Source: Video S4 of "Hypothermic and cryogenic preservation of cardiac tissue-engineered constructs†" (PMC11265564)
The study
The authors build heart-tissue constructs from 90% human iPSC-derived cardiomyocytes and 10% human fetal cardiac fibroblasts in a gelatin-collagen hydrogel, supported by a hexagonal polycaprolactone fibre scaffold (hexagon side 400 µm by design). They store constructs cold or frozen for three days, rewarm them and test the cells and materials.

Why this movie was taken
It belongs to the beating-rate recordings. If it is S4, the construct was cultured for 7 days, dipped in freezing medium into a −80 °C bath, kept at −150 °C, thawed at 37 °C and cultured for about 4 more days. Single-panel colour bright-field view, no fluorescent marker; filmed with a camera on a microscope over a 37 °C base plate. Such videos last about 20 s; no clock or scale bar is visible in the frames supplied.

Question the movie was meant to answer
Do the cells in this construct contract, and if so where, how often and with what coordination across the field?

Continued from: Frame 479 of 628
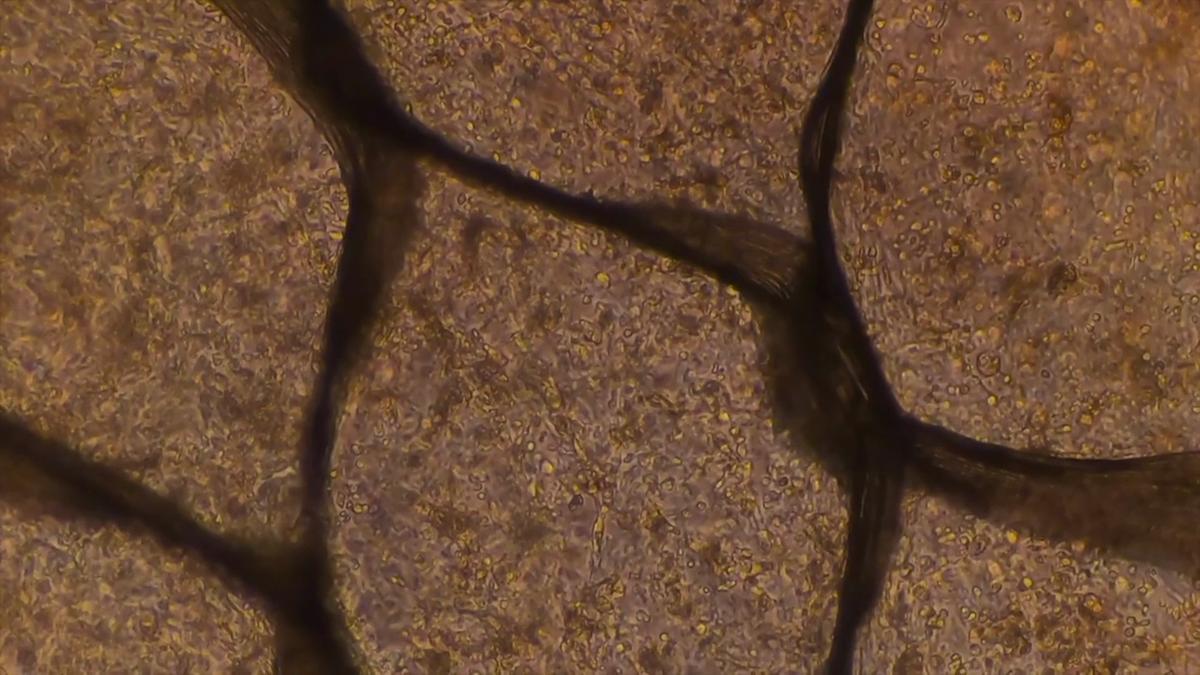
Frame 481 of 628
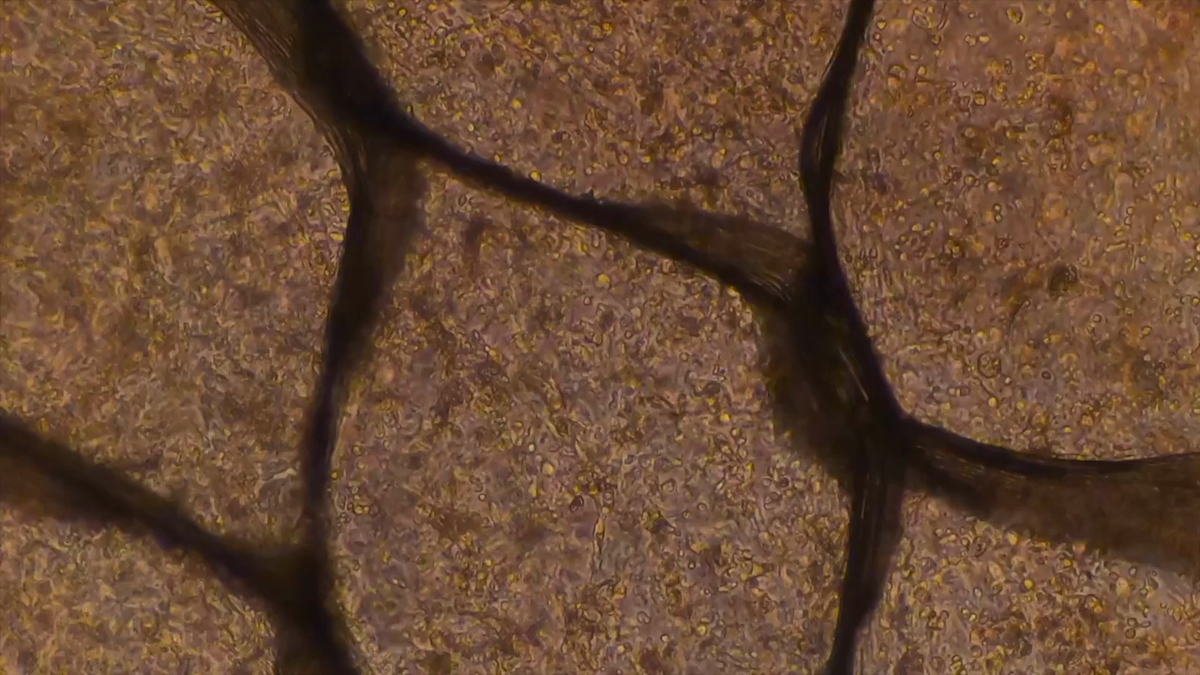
The whole construct is jolted over these two frames. Cells in every hexagon and the fibre walls move the same way by one to two micrometres, the largest displacement seen so far, reversing the jump of the moment before. Cells keep their spacing from one another and from the fibres to within a few tenths of a micrometre, so the field moves almost as one body.

That is hard to explain by contraction. If the movie lasts about 20 s, this step takes only about 0.06 s, whereas shortening in other human iPSC-derived heart tissues takes about 0.17 s to peak (PMC10828555), and a beat would pull cells toward a site instead of carrying stiff walls and gel together. A knock to the stage or camera is the likelier cause, although a hard tug from outside the view cannot be fully excluded. The jolt says nothing about excitation or coupling in these cells.

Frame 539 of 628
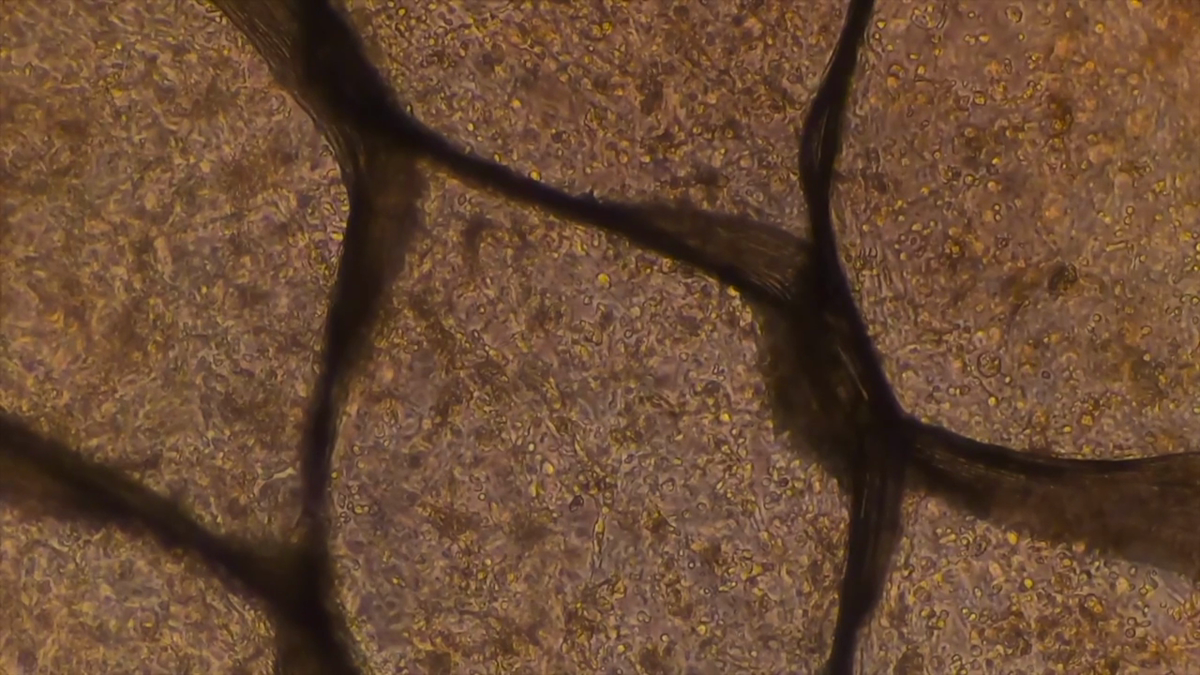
The tissue settles within about a quarter of a second after the jolt, if the movie lasts 20 s, and the weak local beating carries on. The patch beyond the leaning wall contracts near frame 511, on its usual schedule of about once a second, and the large rounded cell across the wall shifts less distinctly near frame 525. The knock therefore neither reset nor stopped the patch's rhythm, which supports an internal pacemaker and not mechanical disturbance as the source of the motion.

In the central hexagon, the rounded cell under the upper wall, the slender cell and its dark neighbour keep their spacing, and the wall keeps its curve. The diagonal band of dark, crowded cells beside the long wall fluctuates slightly in clarity without drawing in the surrounding gel, so it shows neither a beat nor a local contracture. After about 17 s, rhythmic shortening remains confined to small sites.

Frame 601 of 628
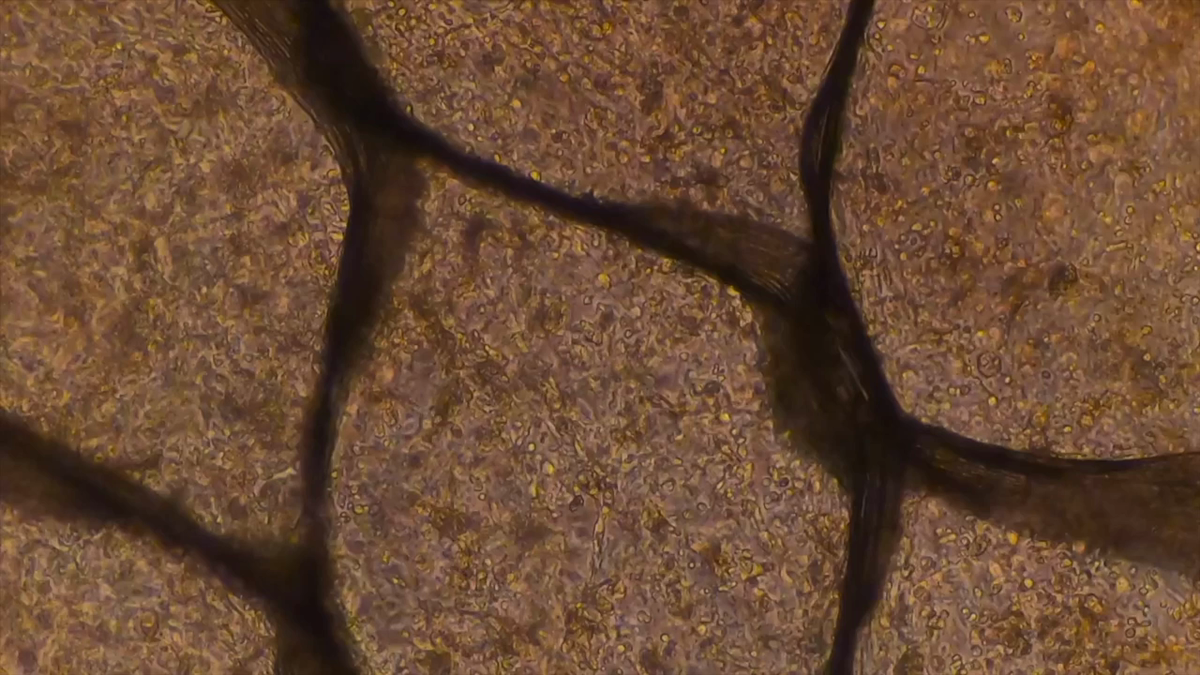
The patch beyond the broad, leaning wall contracts again near frames 543 and 575, and the large rounded cell across the wall shifts near frame 579. The two are close in time once more, after having been out of step, as expected when two independent rhythms of slightly different period drift past one another. Gap-junction coupling between them would instead tend to hold them at one phase.

In the central hexagon, the diagonal dark band keeps its position while its clarity rises and falls, and its neighbours stay put, so no local contracture is supported. If the movie lasts about 20 s, the tissue has been followed for about 19 s, and no contraction has spread across the field. The quiet myocytes are probably quiescent, firing very rarely, or shortening too weakly to displace their matrix. A calcium reporter or electrical pacing could help separate absent excitation from weak force in them.

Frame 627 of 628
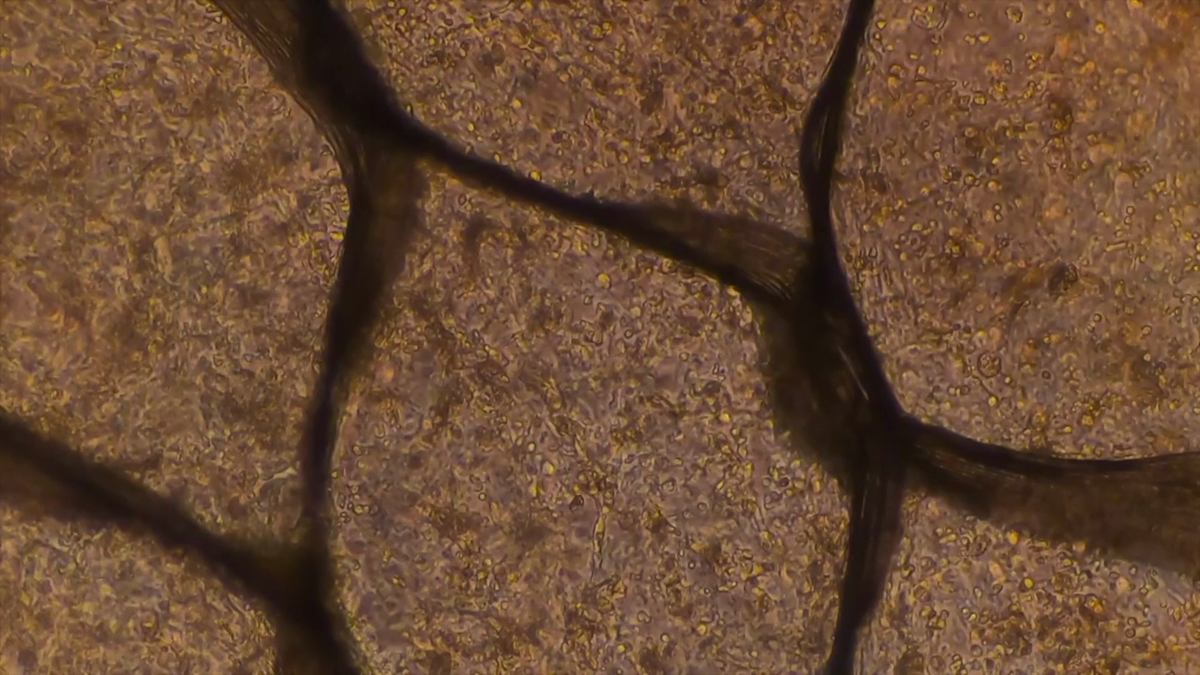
The cardiomyocytes end the recording still beating weakly at isolated sites. The patch beyond the leaning wall contracts near frame 607, its nineteenth beat, with a mean spacing of about 32 frames. If the movie lasts 20 s, that is close to 60 beats per minute, with the pull building in about 0.2 s and easing over about 0.4 s. A faster rise than fall is typical of a cardiac twitch, and both times lie near those measured in other human iPSC-derived cells (PMC3984432). The large rounded cell across the wall moves at about the same moment, on its own slightly slower rhythm.

For the movie's question, then, a few cells contract, but only by a few tenths of a micrometre and without coordination across the field. In the central hexagon, the slender cell and its neighbours hold their places, and the polycaprolactone walls do not bend. Excitation-contraction coupling therefore works in at least one patch. The patchiness cannot be blamed on freezing, because the construct's identity is unlabelled and other regions were not seen.

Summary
Human iPSC-derived cardiomyocytes, mixed with about 10% fibroblasts, fill a gelatin-collagen gel held in a hexagonal polycaprolactone mesh. In working tissue of this kind, pacemaking myocytes depolarise spontaneously, calcium entry and release make sarcomeres shorten, gap junctions spread the excitation, and the gel passes the pull to neighbouring cells and walls.

Here only small, isolated sites complete that cycle visibly. In the hexagon beyond the broad, leaning wall, a patch of cells is tugged and released 19 times between frames 27 and 607, by a few tenths of a micrometre. The large rounded cell in the hexagon across that wall also moves rhythmically, slightly more slowly. The two coincide near frame 191, are out of step near frame 373 and come close again near frame 575, so they probably follow separate pacemakers. The slender cell in the central hexagon, its dark neighbour and the rounded cell under the upper wall keep their spacing, and the walls keep their curvature.

The field and walls also drift together by about 2 µm, and jump together near frames 479 and 481; both look like stage or camera movement and not contraction. The tissue is structurally in place, mostly quiet mechanically, and weakly active in patches.

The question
The movie answers the question partly. Some cells contract: clearly in one patch beyond the leaning wall, and probably at the large rounded cell. A third site, between the patch and that wall, is possible but weak. The clear patch beats every 32 frames on average, close to 60 per minute if the movie lasts 20 s. The rounded cell repeats about every 36 frames, although some of its beats are lost in image jitter. No contraction spreads across the field, and the sites do not hold a fixed phase, so coordination is absent at the scale of the view. In the study's control recording (Video S1 by file order), many areas move rhythmically and further. Cells that look still are not thereby dead, because shortening below about a tenth of a micrometre, or out of focus, would be missed. The construct's identity rests on file order, and one field cannot show whether freezing caused the patchiness.

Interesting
First, the beating sites run at different rates on either side of a polycaprolactone wall. That suggests surviving pacemaking with poor coupling between clusters. In the study's calcium recording of fast-frozen constructs (Video S16 by file order), small clusters also flash rhythmically, some at clearly different intervals, which fits if this movie is S4. Confidence is moderate. Simultaneous calcium and motion imaging, with connexin 43 staining across the wall, would test it.

Second, the clearest motion lies in the hexagons where many cells look rounded and refractile, and one site includes the large rounded cell itself. Rounding is therefore not proof that those regions are inactive, although the rounded cell could be carried passively by a contracting neighbour. Confidence is low, because these hexagons may simply be better focused. Troponin T and live/dead staining of the filmed field would test this.

Third, cells stay still in the open middle of the central hexagon as well as beside its walls. That argues moderately against wall restraint alone and leaves absent excitation, weak force or a gel that absorbs shortening. Calcium imaging at 37 °C with electrical pacing, followed by displacement tracking in a softer gel, would separate these.

